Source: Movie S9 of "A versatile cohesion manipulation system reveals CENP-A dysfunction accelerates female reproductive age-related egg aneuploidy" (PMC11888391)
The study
The authors made knock-in mice whose meiotic cohesin subunit REC8 carries an FKBP12F36V-mClover3 tag, so that it can be degraded with the drug dTAG-13. They use eggs from young females (6-8 weeks) to study how chromosome cohesion and other factors affect chromatid behaviour.

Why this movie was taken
It is the DMSO (solvent) control for an experiment testing actin disruption with Cytochalasin D, with or without dTAG-13. It shows a living metaphase II-arrested REC8-FKBP12F36V-mClover3 egg, matured in vitro. Chromatids are labelled with H2B-mScarlet (grey); nothing else is labelled in this view. Single panel, confocal time lapse, one frame every 6 min, 0 to 300 min on the printed clock, where 0 is the start of imaging. Z-sections were 1.5 µm apart; how they were combined for the movie is not stated. Scale bar 10 µm.

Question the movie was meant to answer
How are the chromatids arranged in a solvent-treated egg, and does their arrangement change during imaging?

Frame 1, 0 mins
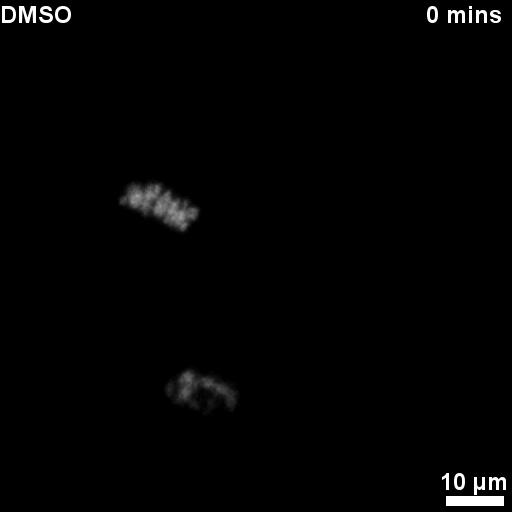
The egg is holding its chromosomes at metaphase II, waiting for a sperm that will not come in this experiment. A mouse egg at this stage has 20 chromosomes, each a pair of sister chromatids joined near the centromere by REC8 cohesin that was shielded from separase during meiosis I. During the arrest itself, other work suggests this cohesin has little such shield and survives because securin and cyclin B1-CDK1 keep separase off (PMC12436617). Spindle microtubules pull sisters toward opposite poles, and cohesin resists; that balanced tension keeps the pairs at the equator, while cytostatic factor (EMI2) blocks the anaphase-promoting complex. Actin holds the spindle near the cortex, and in mammalian eggs it also permeates the spindle. The wider experiment asks how actin disruption affects chromatids with or without REC8; here, with solvent only, both should be intact.

H2B-mScarlet shows only chromatin, so spindle, actin and egg surface must be inferred. The chromatids form a compact band about 13–14 µm long and 5–6 µm thick, with lumpy individual chromosomes packed side by side and no clear stragglers, as expected of an aligned plate seen nearly edge-on. Sisters cannot be resolved individually, so cohesion is inferred from the alignment. About 32 µm away lies a dimmer, looser, arc-shaped chromatin mass, probably the set discarded into the first polar body at meiosis I.

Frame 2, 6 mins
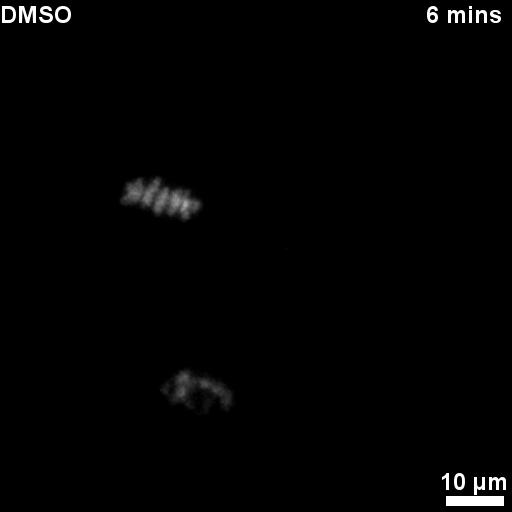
The egg keeps its chromosomes aligned while the plate turns as a unit by about 7–10° and its centre shifts about 1 µm away from the polar-body chromatin. Because the band stays about 13–14 µm long and no chromosome leaves it, this looks like the whole spindle swivelling, not chromosomes losing their attachment. The polar-body chromatin keeps its orientation and drifts only about 0.6 µm sideways, so simple rotation of the entire egg does not fit well. Probably the spindle is shifting within its cortical tether, nudged by cytoplasmic flow: in other metaphase II mouse eggs an actin cap drives streaming that pushes the spindle toward the cortex (PMC8448345). Some tilt in depth could add to the apparent turn.

The chromosomes now separate more clearly into parallel bars lying across the plate, roughly along the inferred spindle axis. That fits sister pairs held under tension between poles, though individual sisters remain unresolved. The clearer gaps probably come from a changed view or small sideways shifts, and give no sign of cohesion loss or anaphase.

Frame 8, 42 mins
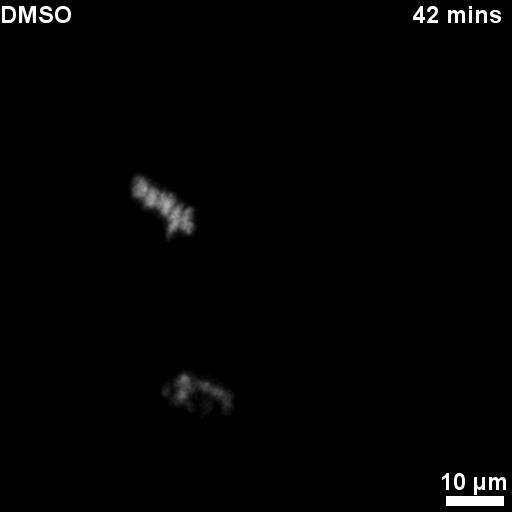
The egg stays arrested at metaphase II while its spindle probably keeps swivelling, now in the opposite sense: the plate turns back past its starting orientation, by 20–25° over 36 minutes. Roughly half of this comes between 12 and 30 minutes and another step of about 7–9° after 36. The polar-body chromatin barely moves or turns, which strengthens the case against whole-egg rotation. The plate keeps its length of about 13–14 µm, and much of its body thins to about 4 µm, which could reflect tilt in depth as much as real tightening.

Within the plate, individual chromosomes shift. At 18 minutes several bars stick out on the side away from the polar body, and another reaches toward it beside a deep notch; by 30 the outline is smooth again, with only a stub left. At 36 a short finger points toward the polar body near one end, and at 42 another, roughly 2–3 µm long, does so near the opposite end, still joined at its base. These are probably chromatid arms reaching poleward, or sister pairs briefly off-centre as their microtubule pulls rebalance. A single chromatid losing cohesion cannot be excluded, but no piece has detached, and two sets have not separated as they would in anaphase.

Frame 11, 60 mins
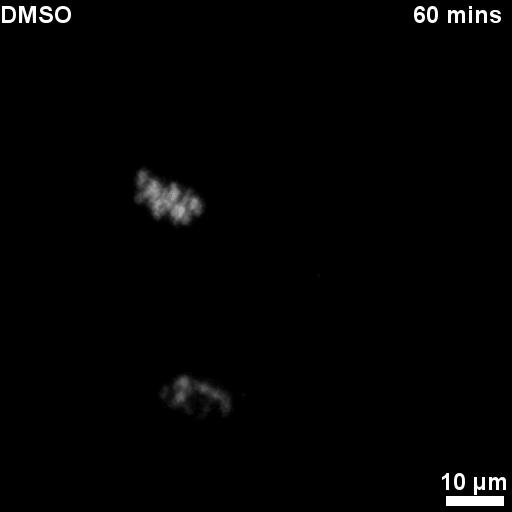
The egg remains at metaphase II, but its chromosomes now occupy a broader plate, its body about 5 µm across instead of about 4, at nearly unchanged length. Most of the broadening happens within the first 6 minutes, as the plate turns back by about 6–10° while the polar-body chromatin stays almost still. The simplest reading is that the spindle is also rolling in depth, so that the disc of chromosomes is seen more obliquely; the rounder, brighter clumps would then be chromosomes viewed closer to end-on. Looser alignment, or sisters stretching apart along the spindle, could also widen it, and H2B alone cannot tell these apart.

The finger at 42 minutes no longer stands out: by 48 minutes a continuous bar crosses the plate near that place, which weakens the idea of an escaping single chromatid. Two other arms project away from the polar body at 54 minutes, then shorten. From 54 the far end of the plate also forks, with one lobe on each side of the equator, both still joined to the plate. Excursions on either side fit attached chromosomes under shifting microtubule pull. No two separating sets appear, so nothing suggests anaphase.

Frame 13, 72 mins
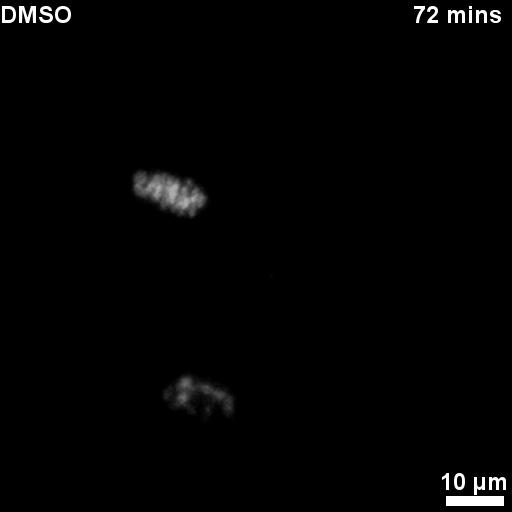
The egg stays at metaphase II, and its chromosomes settle back into a tidier plate, still roughly 13 µm long. The body of the plate remains about 5 µm across; what shrinks is its widest part, from about 7 to a little over 6 µm, as projecting arms are taken in. This change weakens the idea that the ragged outline at 60 minutes marked progressive loosening of sister pairs. The plate has not returned to its thinner form at 42, however, so either the spindle is still rolled in depth or chromosomes lie a little more loosely along its axis; H2B alone cannot separate these.

The outline tightens first on the side of the arms, by 66 minutes, while two lobes still splay apart at one end. By 72 that end becomes blunt and compact, with chromosomes again forming closely packed bars across the plate, which has turned about 7° over the interval. The splayed chromatin therefore probably belonged to attached chromosomes, not to chromatids escaping after losing cohesion. The polar-body chromatin drifts less than 0.5 µm and keeps its orientation, so the spindle probably still swivels independently within its cortical tether. No chromosome detaches and no anaphase begins.

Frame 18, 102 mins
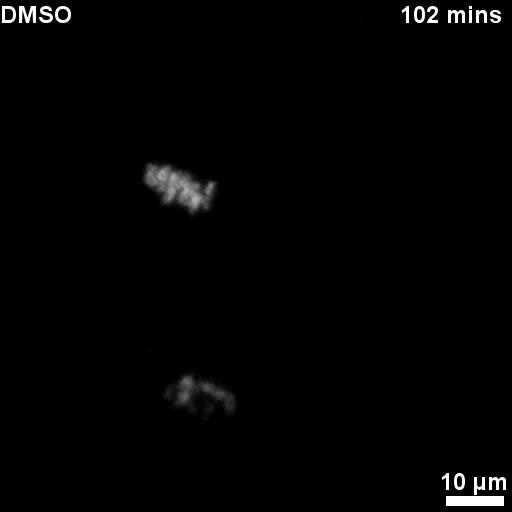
The egg remains at metaphase II, with its spindle probably rocking back and forth. The plate reverses its last turn, swinging about 17° by 84 minutes, then comes back about half of that by 90, and its centre moves about 2 µm, mostly after 90 minutes and away from the polar body. The polar-body chromatin hardly changes, so this again looks like the spindle shifting within a loose tether. Such reversals suggest fluctuating forces more than steady turning.

The plate broadens briefly at 96 minutes, its body reaching about 6 µm, and is back to about 5 µm by 102. While it is broad, the chromatin at its very end forms two lumps with a wide notch between them, one on each side of the equator, a split already hinted at 90, and the neighbouring bar also looks divided. By 102 the end lumps form a nearly continuous bar, about 4–5 µm long, that projects on the side away from the polar body. This is probably a sister pair stretched between opposite poles but still linked, which would fit intact cohesion. Overlapping arms or a prematurely separated pair cannot be excluded. The other chromosomes stay aligned, so this is not anaphase.

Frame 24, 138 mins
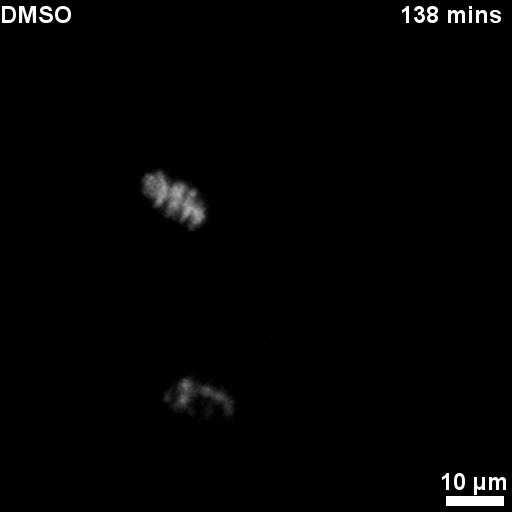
The egg stays arrested at metaphase II while neighbouring chromosomes at one end of the plate take turns off-centre. At 108 minutes the end chromosome still shows its lump on the side away from the polar body, while the bar next to it already reaches toward the polar body. By 114 the two lie close together, and at 120 the long bar, about 6–7 µm, projects 2–3 µm toward the polar body, with dimmer chromatin still beside it at the tip of the plate. The two projections therefore probably belong to different chromosomes, not to one swinging across the equator. The long bar has largely drawn back by 138, as expected of an attached pair.

At the opposite end a small lump stands off on the polar-body side at 126 and 132 minutes, set apart by a narrow gap, and is joined again by 138. The plate now shows a few thick bars with clear gaps, probably neighbouring chromosomes bunched and viewed from a new angle. From 126 it turns about 10° and moves about 2.5 µm toward the polar-body chromatin, mostly after 132, while that chromatin hardly shifts. The spindle has therefore probably been carried as a unit, perhaps by cytoplasmic flow. No chromosome visibly detaches and no anaphase begins.

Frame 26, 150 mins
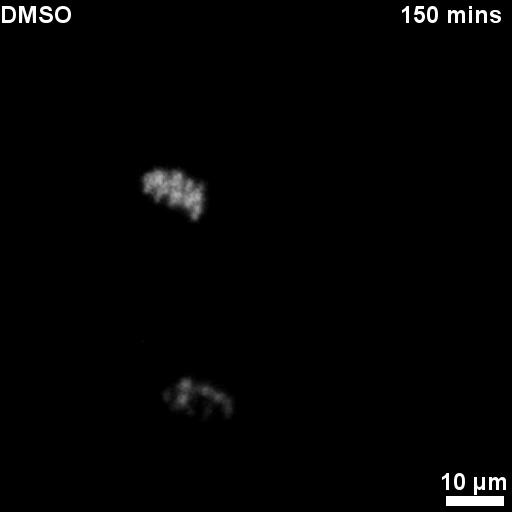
The egg remains at metaphase II, and its spindle probably swings and shifts partway back. The plate turns back about 7–8° in 12 minutes and its centre moves about 1.4 µm away from the polar-body chromatin, recovering about half of the earlier approach. With the polar-body chromatin nearly still, this fits a spindle jostled within its cortical tether, rather than one carried steadily in one direction.

The thick bunches of chromosomes become less distinct: the rounded clump at one end loosens by 144 minutes, with a short arm on the polar-body side that is mostly absorbed by 150, and by then the gaps are partly filled by smaller lumps, probably through modest repacking or a changed view. At the opposite end, which is blunt at 144, a continuous bar about 6 µm long now crosses the plate and projects roughly 2 µm toward the polar body. It is probably another off-centre sister pair or overlapping arms. Its unbroken connection gives no clear sign of cohesion loss, and no two sets separate.

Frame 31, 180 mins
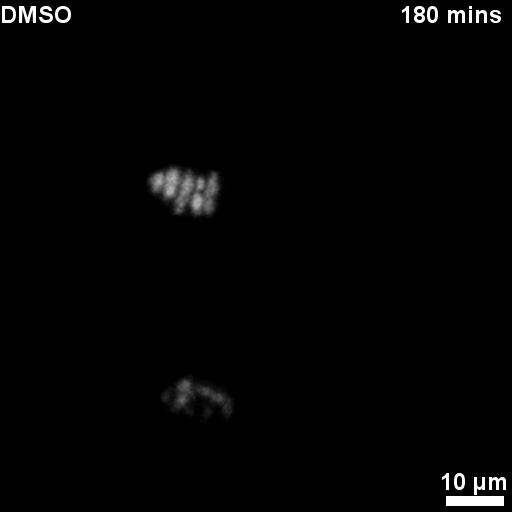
The egg stays arrested at metaphase II, but its plate broadens and its chromosomes become much easier to tell apart. By 156 minutes the bar that projected toward the polar body has shortened, and lumps separate at both ends of the plate. At 162 the plate is at its most ragged, its body about 6–7 µm across instead of 5, with one arm reaching about 2–3 µm out on the side away from the polar body. By 168 that arm is mostly back among parallel bars, so it probably belonged to a chromosome still attached and pulled from both poles.

The plate does not narrow much again. At 174 chromosomes at one end are offset away from the polar body, and those near the other end form lumps on both sides of the equator. By 180 about five clear bars cross the plate, roughly 7 µm long at one end and 4 µm at the other. This wedge could reflect oblique tilt or sister pairs stretched unequally. One bar looks like two lumps with a narrow gap across the equator: perhaps stretched sisters, overlapping chromosomes or an early separation, which H2B cannot distinguish. The plate turns about 13° by 162, then a few degrees back, and moves nearly 2 µm sideways past the almost still polar-body chromatin, again suggesting spindle drift. The two halves are not parting as in anaphase.

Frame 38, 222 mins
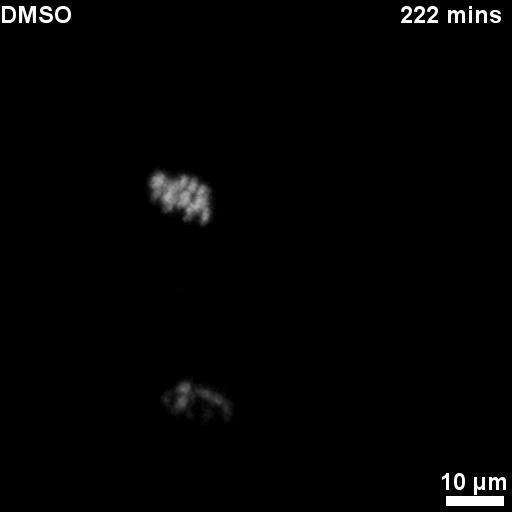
The egg remains at metaphase II, and chromosomes that looked nearly split across the equator close up again. At 186 minutes the two bars at the plate's broad end each appear as paired lumps with a narrow gap, and at 192 most bars along the plate do, giving two facing rows about 6 µm across in all. These rows are the best candidates in this egg so far for sister chromatids stretched toward opposite poles, and they do not move apart: by 204 most gaps have filled and the plate is compact. This weakens the early-separation reading at 180 and fits joined sisters whose stretch fluctuates ("breathing") under spindle tension, although overlap or a changed view could also hide a gap.

The wedge evens out by 210 into similar parallel bars, so it was probably temporary tilt or uneven alignment. From 216, chromatin at the same end again reaches toward the polar body, and by 222 two short arms project about 1–2 µm, still joined to the plate. Between 216 and 222 the plate turns about 15° while the polar-body chromatin barely moves, so spindle swivelling probably continues in brief bouts. No chromosome detaches and no anaphase begins.

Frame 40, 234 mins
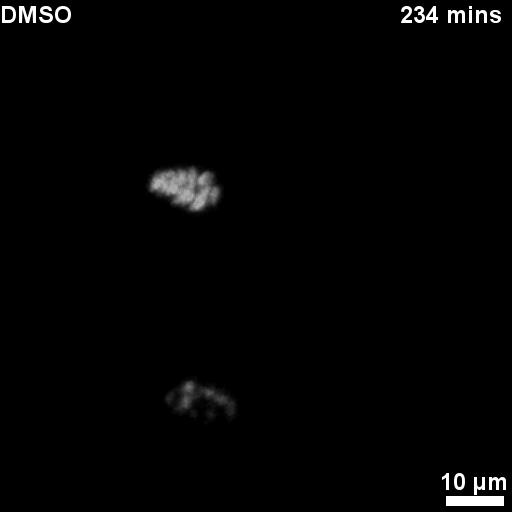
The egg remains arrested at metaphase II, and the spindle probably makes another quick swing, undoing the last one. The plate turns back about 15° by 228 minutes, with a smaller turn of about 5° the other way by 234, and its centre moves about 1.5 µm, mainly away from the polar-body chromatin, which drifts just under 1 µm sideways. The plate is broad and nearly rectangular at 228, about 7 µm across, so the spindle may also have rolled in depth.

The two arms that reached toward the polar body no longer stand out by 228, as expected if their chromosomes stayed attached. By 234 the plate is a wedge again: chromosomes pack closely at one end, while at the other, where those arms were, a lump on the side away from the polar body is set off by a narrow gap from two bars on the near side. Similar gaps closed after 186 minutes, so stretched sisters or neighbours offset along the spindle are likelier than lost cohesion, though H2B cannot exclude it. The gap is confined to one end, unlike anaphase.

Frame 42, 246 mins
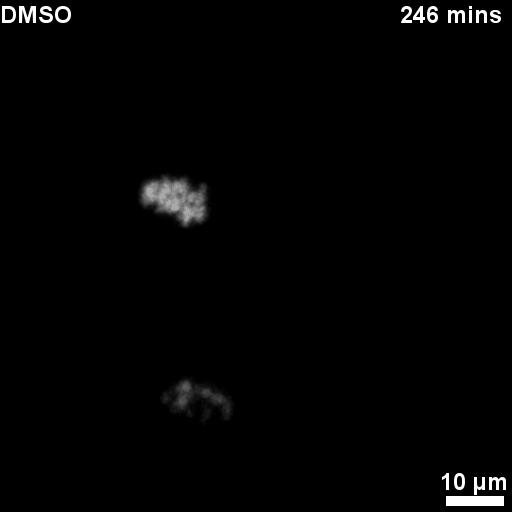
The egg stays arrested at metaphase II, and its spindle probably makes another short journey through the cytoplasm. The plate turns about 10° by 240 minutes while its centre shifts about 1 µm, mostly sideways, then moves nearly 2 µm, mainly toward the polar-body chromatin, over the next 6 minutes. That chromatin drifts less than 0.5 µm per frame, so the plate again moves largely on its own, reversing the retreat seen before 234.

The chromosomes at the loosely packed end keep rearranging. The narrow gap there is partly filled by 240 and no longer clear at 246, again favouring stretched or offset sister pairs over lost cohesion. Chromatin at that end is now offset toward the polar body, giving the plate a stepped outline, while a thin arm, still joined at its base, reaches about 2 µm the other way. It could be a chromosome arm or one sister of a stretched pair; overlap could hide a break. The main plate remains undivided, with no sign of anaphase.

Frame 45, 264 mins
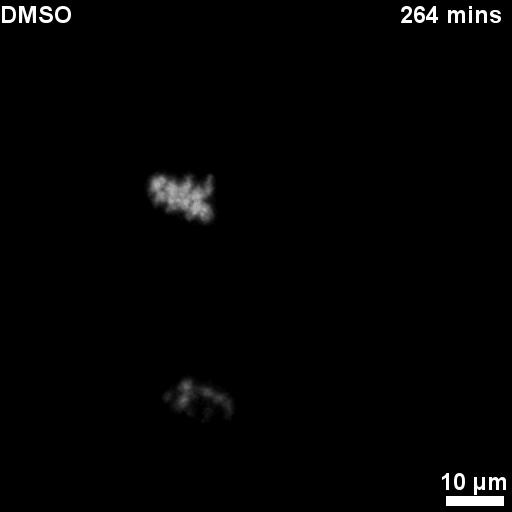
The egg stays arrested at metaphase II, but chromosomes at the loosely packed end now hold arms out for longer than in most earlier excursions. The thin arm facing away from the polar body is present in every frame since 246 minutes and has lengthened to roughly 3 µm, while a shorter arm of about 2 µm appears beside it by 258. Both remain joined to the plate at their bases, so these are probably arms of attached chromosomes, or sister pairs pulled off-centre. The longer arm's persistence makes a stretched or prematurely separated sister harder to dismiss.

The step on the polar-body side smooths out by 252, so the chromosomes there have probably repacked or come into a different view. The plate's orientation changes by no more than about 5° through the interval, unlike its earlier swings, and its centre ends a little over 1 µm to the side, past nearly still polar-body chromatin. The spindle is therefore probably in a quieter spell, drifting more than swivelling, and the arms lengthen without any large turn to explain them. The plate does not divide into two sets, so anaphase has not begun.

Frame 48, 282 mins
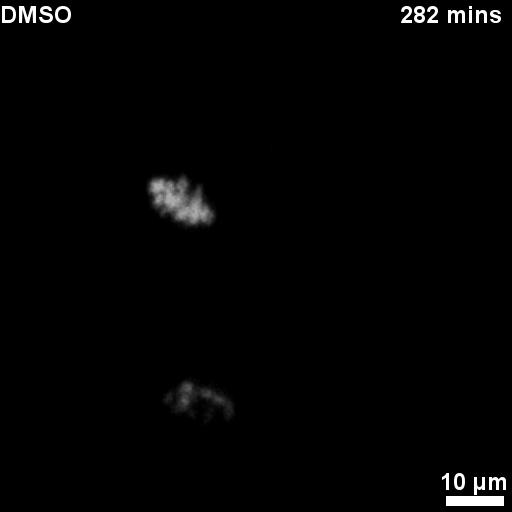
The egg remains arrested at metaphase II, and the chromosome whose arm had been lengthening is probably being drawn back among its neighbours. By 270 minutes the thin arm is shorter and merges into a thicker bar; at 276 its tip stands only about 2 µm from the plate. At 282 a tapered arm of about 2–3 µm sits nearer the plate's middle on a broad, continuous base, perhaps the same chromosome. This favours an attached pair under fluctuating pull, although a separated sister could also move back.

Elsewhere, a small hooked arm on the polar-body side is clear at 276 and mostly absorbed by 282, while a notch opens between two arms on the opposite side. The plate turns roughly 10°, in steps before 270 and after 276, beside nearly still polar-body chromatin, so spindle swivelling probably continues. No chromosome visibly detaches, and the plate does not divide.

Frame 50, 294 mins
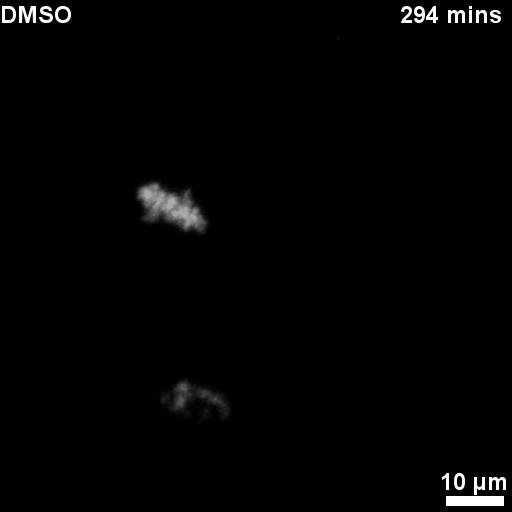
The egg stays arrested at metaphase II, with its plate still undivided as the 5-hour recording nears its end. The notch between the two arms facing away from the polar body largely closes by 288 minutes, and one of those arms merges with the plate. The tapered arm becomes a thinner, dimmer tip of about 2 µm, so its chromosome has probably been drawn partly back or tilted.

Meanwhile, another arm appears on the polar-body side near the opposite end of the plate: slender at 288, it is broader and dimmer by 294, reaching about 2–3 µm but still joined. These arms lie at different places along the plate, so they are probably different attached chromosomes off-centre, not two sisters parting; overlap still hides individual sisters.

After 288 the plate moves about 1 µm, partly toward the nearly still polar-body chromatin, with little turning, so the spindle has probably drifted as a unit.

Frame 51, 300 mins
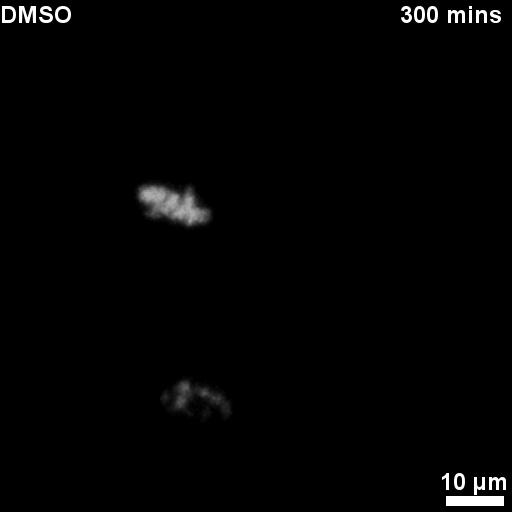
The egg ends the 5-hour recording still at metaphase II, with its chromosomes gathered in one plate about 13 µm long. Over the last 6 minutes the plate turns only about 5° while its centre shifts less than 0.5 µm and the polar-body chromatin stays nearly still, so the spindle has probably rocked slightly once more.

The thin, dim arm facing away from the polar body becomes thicker and brighter, continuous with a bar about 6 µm long across the plate. Its weakening at 294 was therefore more likely tilt or a brief fluctuation than steady retraction. The bar fits a joined sister pair under tension, though overlapping chromosomes could look the same. The broad arm on the polar-body side shortens to about 1–2 µm, and chromosomes at that end pack into a denser clump.

Overall, this solvent-treated egg kept its chromatids aligned but mobile, with no visible detachment or anaphase, as expected if cohesion held.

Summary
In a metaphase II egg, REC8 cohesin near the centromeres holds sister chromatids together while spindle microtubules pull them toward opposite poles. Cytostatic factor blocks anaphase, so aligned chromosomes can wait for fertilisation while forces act on them. Only H2B is visible here; the rest is inferred.

The egg began with a compact plate about 13–14 µm long (0 min) and kept one undivided plate to 300 min, mostly 12–14 µm long. The plate repeatedly turned by about 5–20°, reversed, and drifted by 1–3 µm at a time beside nearly still polar-body chromatin, so the spindle probably swivelled within a loose tether. By about 200 min it lay roughly 6 µm from its starting place relative to that chromatin; it finished near its starting orientation, about 3 µm away.

Chromosomes were less steady than the plate as a whole. The plate's body thinned to about 4 µm at 42 min, broadened at 48, and was about 6 µm across at 96 and 6–7 µm at 162. From 174 to 192 min many bars appeared as paired lumps facing each other across the equator; most gaps had filled by 204. From 246 to 300 its outline was more irregular, with projecting arms that shortened or reappeared. No separate chromatin piece was seen leaving the plate.

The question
The movie largely answers it for this egg. Chromatids lie side by side in one equatorial plate, seen compact at 0 and 72 min and as parallel bars at 180. Their overall arrangement persists, but its details change: individual chromosomes shift, bars widen or narrow, and arms project. The outline is stepped at 246 and an arm still projects at 300, so the plate ends less tidy than it began.

No frame shows scattering or anaphase. The contrast with the companion dTAG-13 egg (Movie S11) is clear: there, compact chromatin pieces leave the plate from about 24–30 min and do not rejoin it, whereas here none does in 300 min. The other solvent control (Movie S5) shows pieces standing off its plate at 75–95 min and gathered again by 115, so brief excursions alone need not mean lasting loss of cohesion. Sister pairs remain unresolved, and overlap or tilt in depth could hide gaps. Intact cohesion is therefore supported, not demonstrated, and one egg per movie cannot show what actin or REC8 contributes in general.

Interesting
1. The plate turns in brief, reversible bouts while polar-body chromatin barely moves. Spindle rocking driven by actin flow or changing cortical attachment is a guess; in other metaphase II mouse eggs, actin-driven streaming pushes the spindle toward the cortex (PMC8448345). I am fairly sure the motion is independent, but unsure of the cause. Labelling microtubules, cortex and actin, with 3D tracking and acute actin inhibition, would test it.

2. The plate end where arms often project (120, 246) seems looser than the other, which is often densely packed. Uneven microtubule pull, local spindle shape or viewing angle could explain this. My confidence is low to moderate, since rolling may change which chromosomes occupy that end, and the usually dense end also put out arms at 54–60 and 288–294. Tracking kinetochores and poles in 3D would show whether the asymmetry is real.

3. Polar-body chromatin keeps its loose arc for 5 hours but loses about a quarter of its H2B signal, while the egg's plate becomes roughly a quarter to a third brighter. Bleaching alone would not brighten the plate. Continued H2B-mScarlet production in the egg but not the polar body, opposite depth shifts, or early polar-body degeneration are guesses. Confidence in the opposite trends is moderate, because display limits clip the brightest plate chromatin, and in the cause low; summed 3D intensity with DNA-damage and membrane-integrity markers would help.

